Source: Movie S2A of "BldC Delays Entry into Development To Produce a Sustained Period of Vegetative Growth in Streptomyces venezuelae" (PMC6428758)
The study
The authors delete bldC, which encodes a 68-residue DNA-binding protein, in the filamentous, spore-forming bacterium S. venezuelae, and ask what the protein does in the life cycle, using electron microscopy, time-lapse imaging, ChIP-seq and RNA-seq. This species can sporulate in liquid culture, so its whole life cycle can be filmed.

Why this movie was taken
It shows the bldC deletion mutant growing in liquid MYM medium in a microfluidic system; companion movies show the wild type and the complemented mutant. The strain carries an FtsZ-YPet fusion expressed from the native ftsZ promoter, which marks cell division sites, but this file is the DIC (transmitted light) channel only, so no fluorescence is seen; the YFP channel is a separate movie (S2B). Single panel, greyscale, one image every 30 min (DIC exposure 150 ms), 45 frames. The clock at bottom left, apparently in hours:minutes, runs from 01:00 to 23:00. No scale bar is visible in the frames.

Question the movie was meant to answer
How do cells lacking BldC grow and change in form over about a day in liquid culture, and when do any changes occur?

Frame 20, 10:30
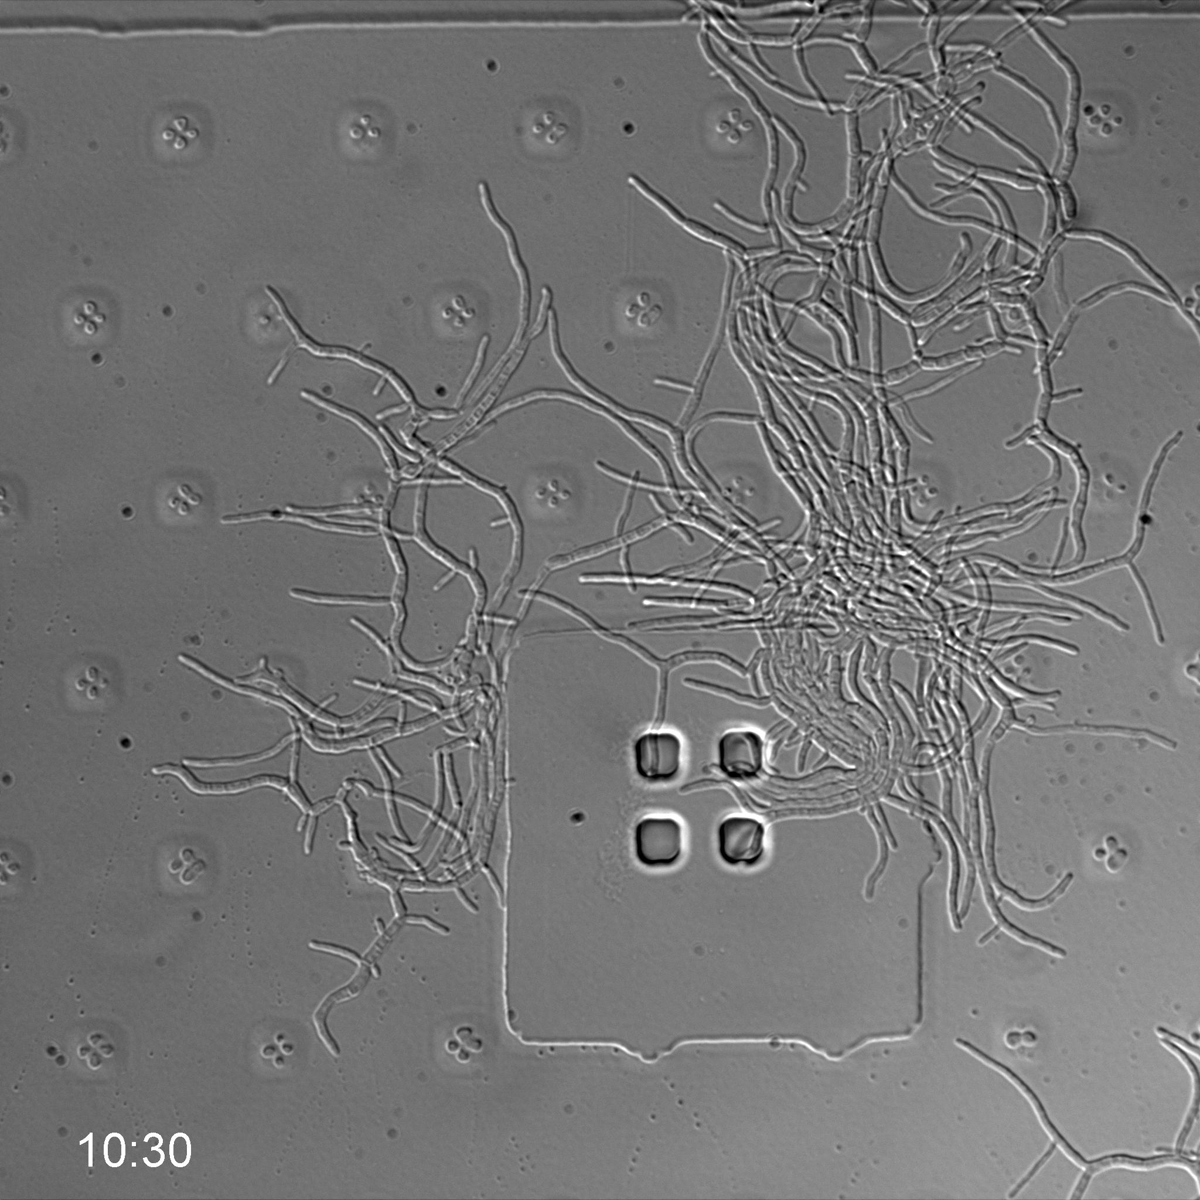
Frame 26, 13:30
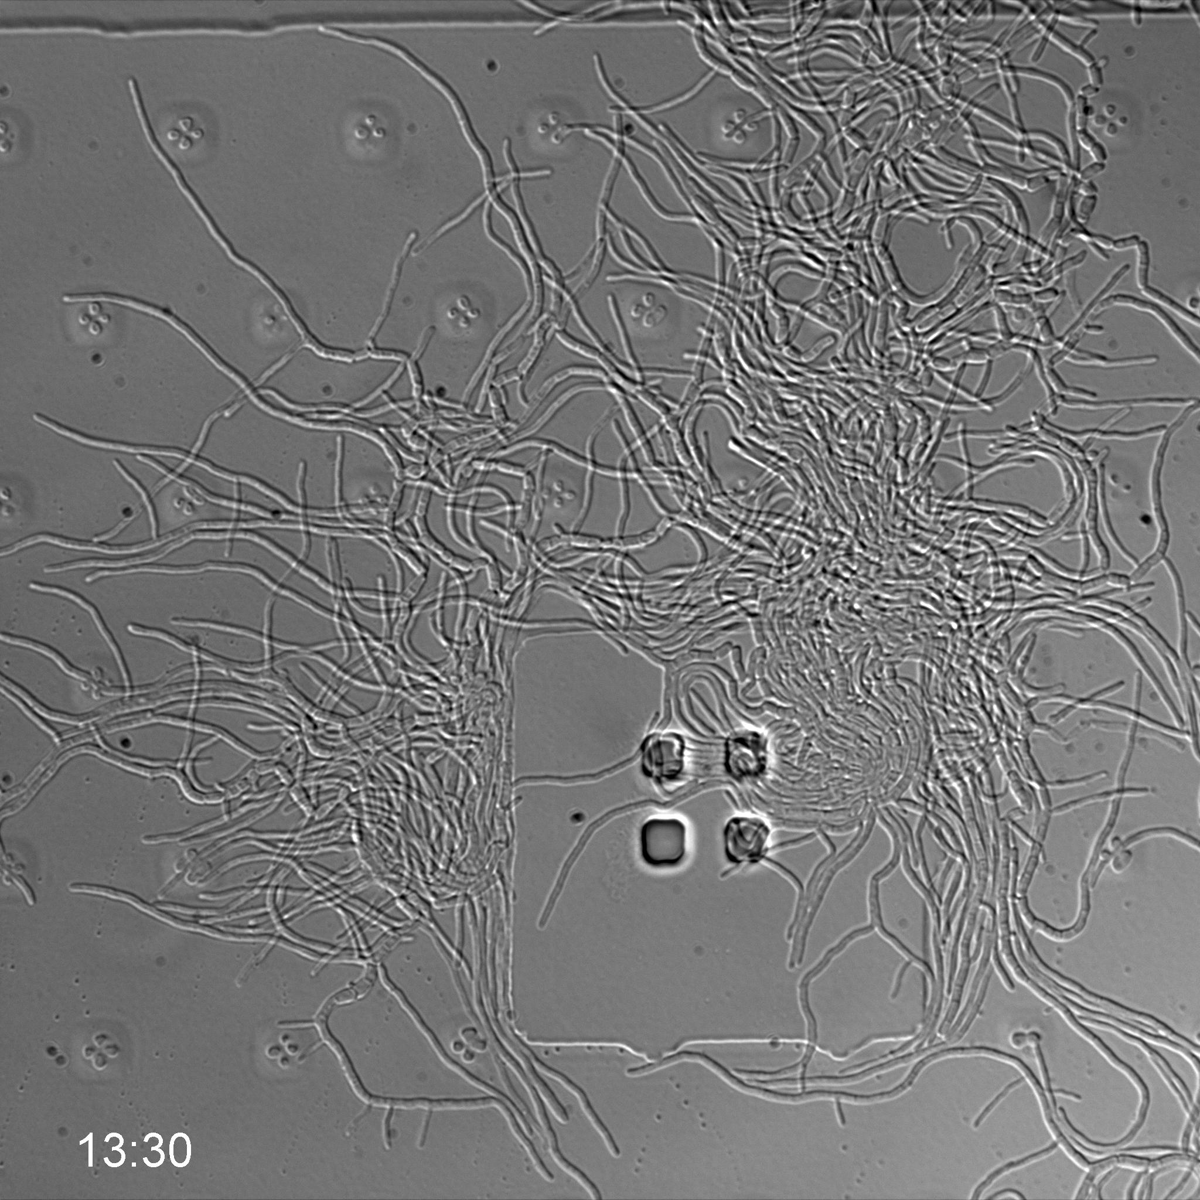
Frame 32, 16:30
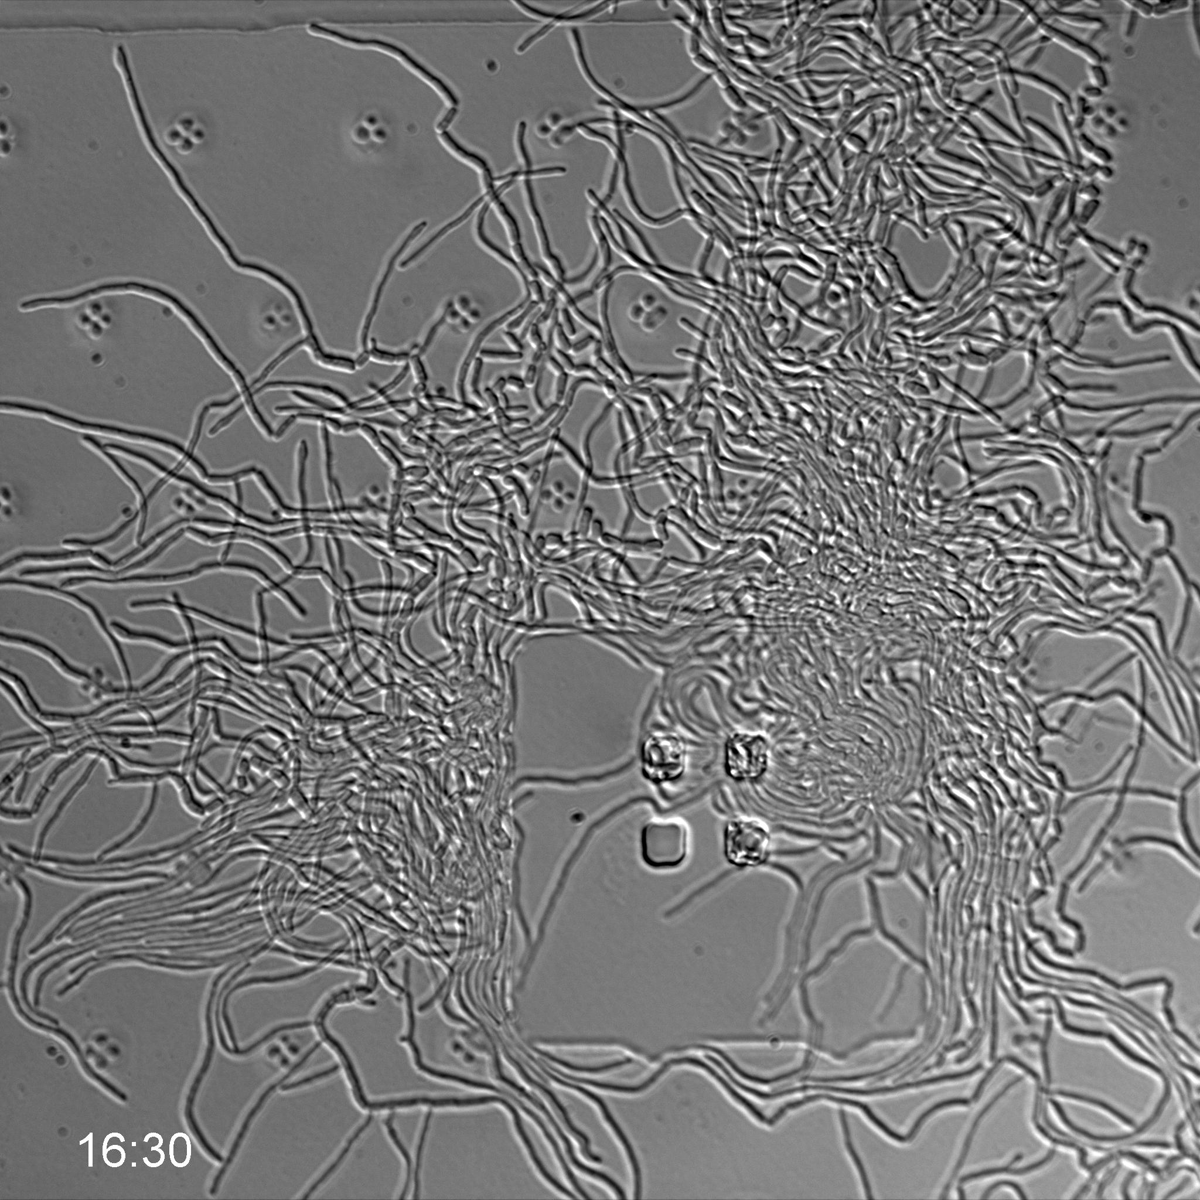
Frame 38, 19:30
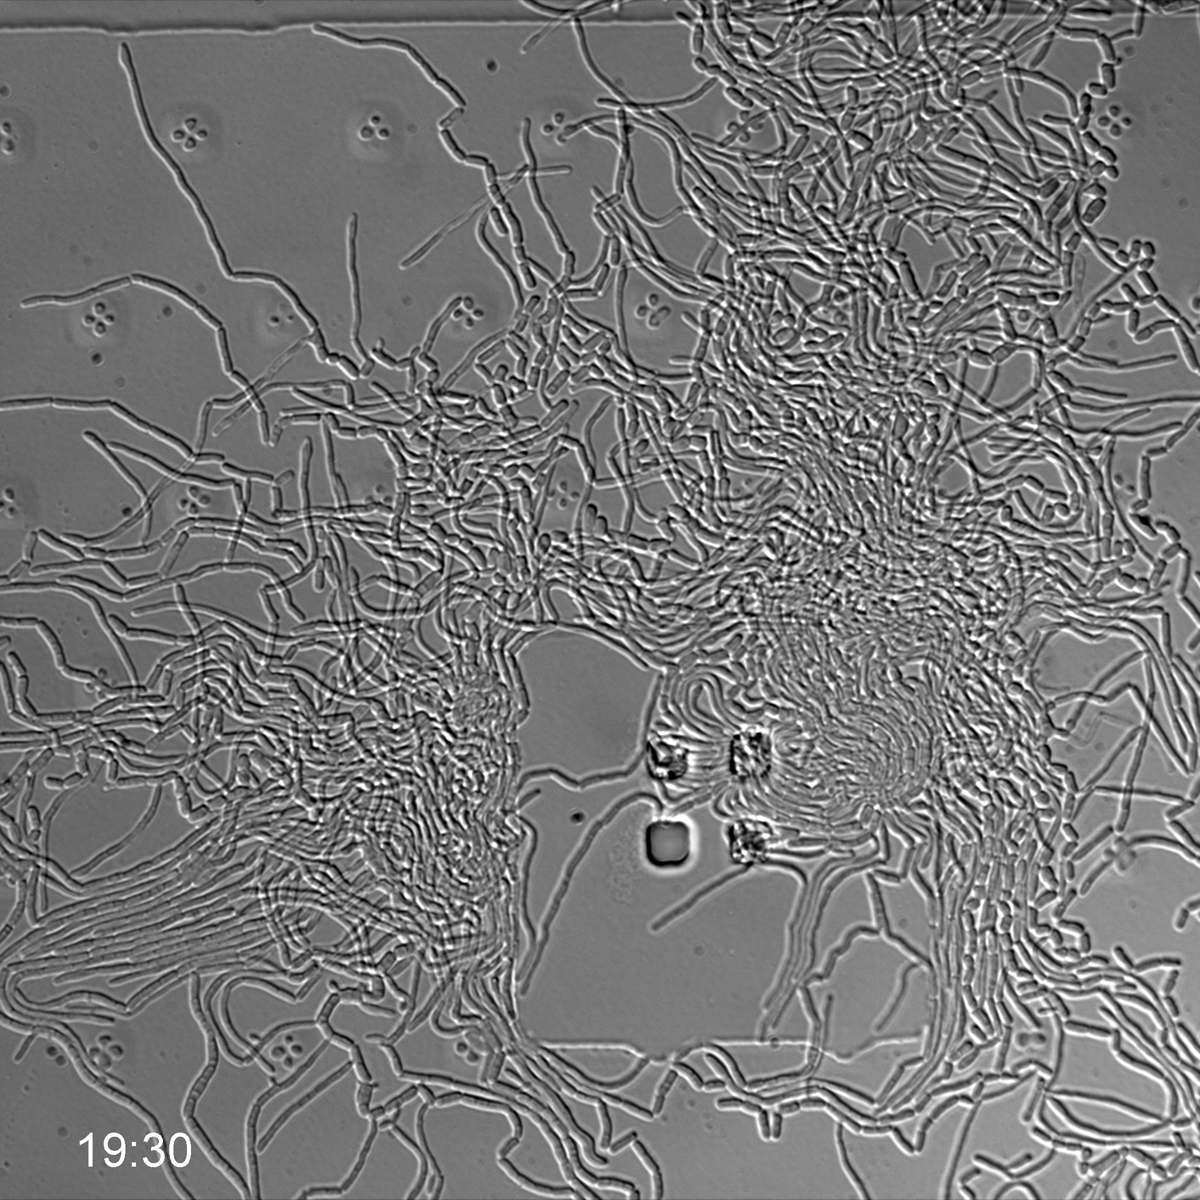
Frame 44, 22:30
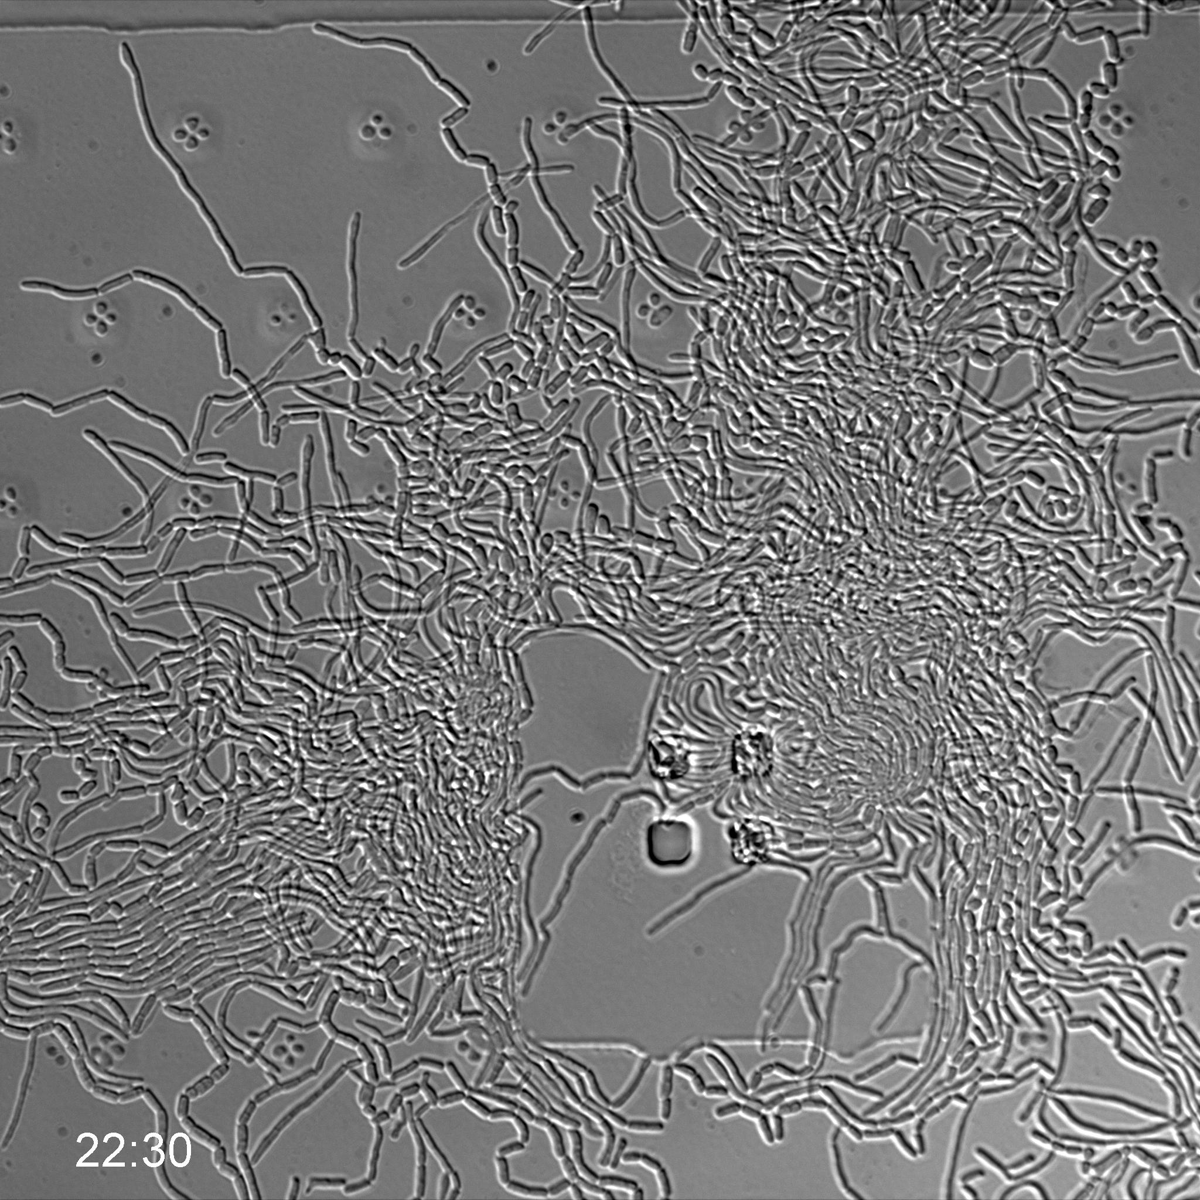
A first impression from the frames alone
Hyphae turn from smooth curves into zigzags of straight segments, as if a whole hypha underwent serial snapping separation. Frames: smooth hyphae become angular within one or a few 30-min intervals. The segments between bends stay straight and stay joined, often bending alternately to either side. Established: some actinobacteria separate daughters abruptly, with one side of the junction holding as a hinge (V-snapping). Inference: the mutant may separate vegetative-like compartments by serial V-snapping, instead of rounding up a file of near-equal spores. Fracture of one wall layer at septa, rather than slow wall digestion, would explain the suddenness and the persisting attachment. The 30-min interval cannot show whether each bend is instantaneous.

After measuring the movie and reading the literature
Smooth hyphae kink into attached zigzags
Filaments of this bacterium turn from smooth curves into zigzags of attached straight pieces, probably as neighbouring cells come apart, but the normal strain does it too and fast hinged separation was already described for this species.

What cannot be settled comes first. Frames are 30 minutes apart and there is no wall or membrane dye, so rupture, its speed and wall fracture are untested. The one numerical test of whether bends lie at FtsZ-marked division sites was inconclusive: above the 90th percentile of random positions in one of four frames at one site, and in none at the other.

Streptomyces grows as long filaments that are cut by cross-walls when they sporulate. The first reader saw mutant filaments turn from smooth curves into zigzags and proposed that the mutant separates vegetative-like compartments by serial snapping.

The shape change is real in all four named places. I looked closely at six kinks in three isolated mutant hyphae. Two, both in one hypha, arise between frames 29 and 30. One is gradual, sharpening from frame 28 to 36, and three cannot be timed because of defocus or sampling. Suddenness is thus true of some kinks only. Drift and repeated frames do not explain them.

Cross-walls remain the likeliest location. In one hypha a septum was visible in DIC at one of two future bends, and fading FtsZ bands were seen near both. Gaps and folds between straight pieces follow elsewhere. Against this, the gradual bend has only a faint band, and in the third hypha bands are too dense for a match to mean anything. In the wild-type hypha FtsZ foci remain near bends, so I drop any general rule about ring age.

Both control DIC movies show zigzags. One wild-type hypha kinks at frames 28 and 29, and complemented hyphae kink at several points within one interval, for example frames 22-23. Many wild-type hyphae stay unkinked, and rates were not counted. A mode special to the mutant is not supported, though a difference in frequency is untested.

The source paper displays angular chains in Fig. 3 without comment, and the passages I read mention septation and spores but no kinking. PMC4999543 already describes fast, hinged, V-snapping-like spore separation with chain reactions in this species, under similar microfluidic and spent-medium conditions.

I judge separation at cross-walls about 80% likely and fast hinged snapping about 65%, the latter resting mostly on that paper. Slow splitting followed by pushing is the main rival, at about 25%. What is left as new is only the mutant background and a weak hint, from one hypha, that separation starts at older septa. Imaging at seconds, with a wall dye and kink counts in each strain, would test it.

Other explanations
1. Slow septum splitting with joints rotated by growth or pushing: about 0.25. For: gradual kink in B (1 of 6); kink 1 widens; traced length of hypha A rises from about 230 to 255 px between hand-chosen ends. Against: 2 of 6 appear within 30 min, which is still too slow to exclude it; published fast kinetics. 
2. Bending by elongation or crowding without separation: about 0.1. For: hypha B has no clear septum at its bend. Against: gaps and breaks follow elsewhere; A, B, C and the wild-type hypha lie in open space, so close packing is not required there. 
3. Osmotic or medium-switch shock: about 0.03. The switch was hours earlier, although the medium was not measured. 
4. Imaging artefact: below 0.02. 
5. A separation mode special to the mutant: about 0.05. Against: 2 of 2 control DIC movies show zigzags. Rates per strain were not compared.

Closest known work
PMC4999543 (opened by passages), the nearest. Same: S. venezuelae, sporulating hyphae, microfluidic chamber, spent medium; separation "fast and hinged, similar to the V-snapping", "chain reaction" along one hypha, asymmetric hinges by SEM. Differs: no bldC mutant in the passages read; sporulation filmed in phase contrast every 5 min. Its movies and figures were not viewed. Left as new: only the bldC mutant background, and an unproven hint about which septa open first. 
PMC5485038 (opened by passages): bldO mutant in the same FtsZ-YPet microfluidic system; says sporulation septa lead to constriction and cell-cell separation while vegetative cross-walls do not. No kinking in the passages read. 
PMC6428758, the source.

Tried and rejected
FtsZ and turning-angle kymograph: kinks stand out from frame 30 but arclength drifts, so septum matching failed there. FtsZ contrast at kink sites: inconclusive, 1 of 4 and 0 of 4 frames above the null 90th percentile. Extending septum matching to hyphae B and C: B faint, C uninformative because bands are dense. Wild-type angle trace: the hypha is already wavy and the trace noisy; the wild-type kinks rest on DIC. The general claim that kinks sit on faded rings was dropped, because wild-type foci stay near bends. One complemented crop did not cover the kinking branch and was not used. Drift and spliced-frame artefacts rejected.

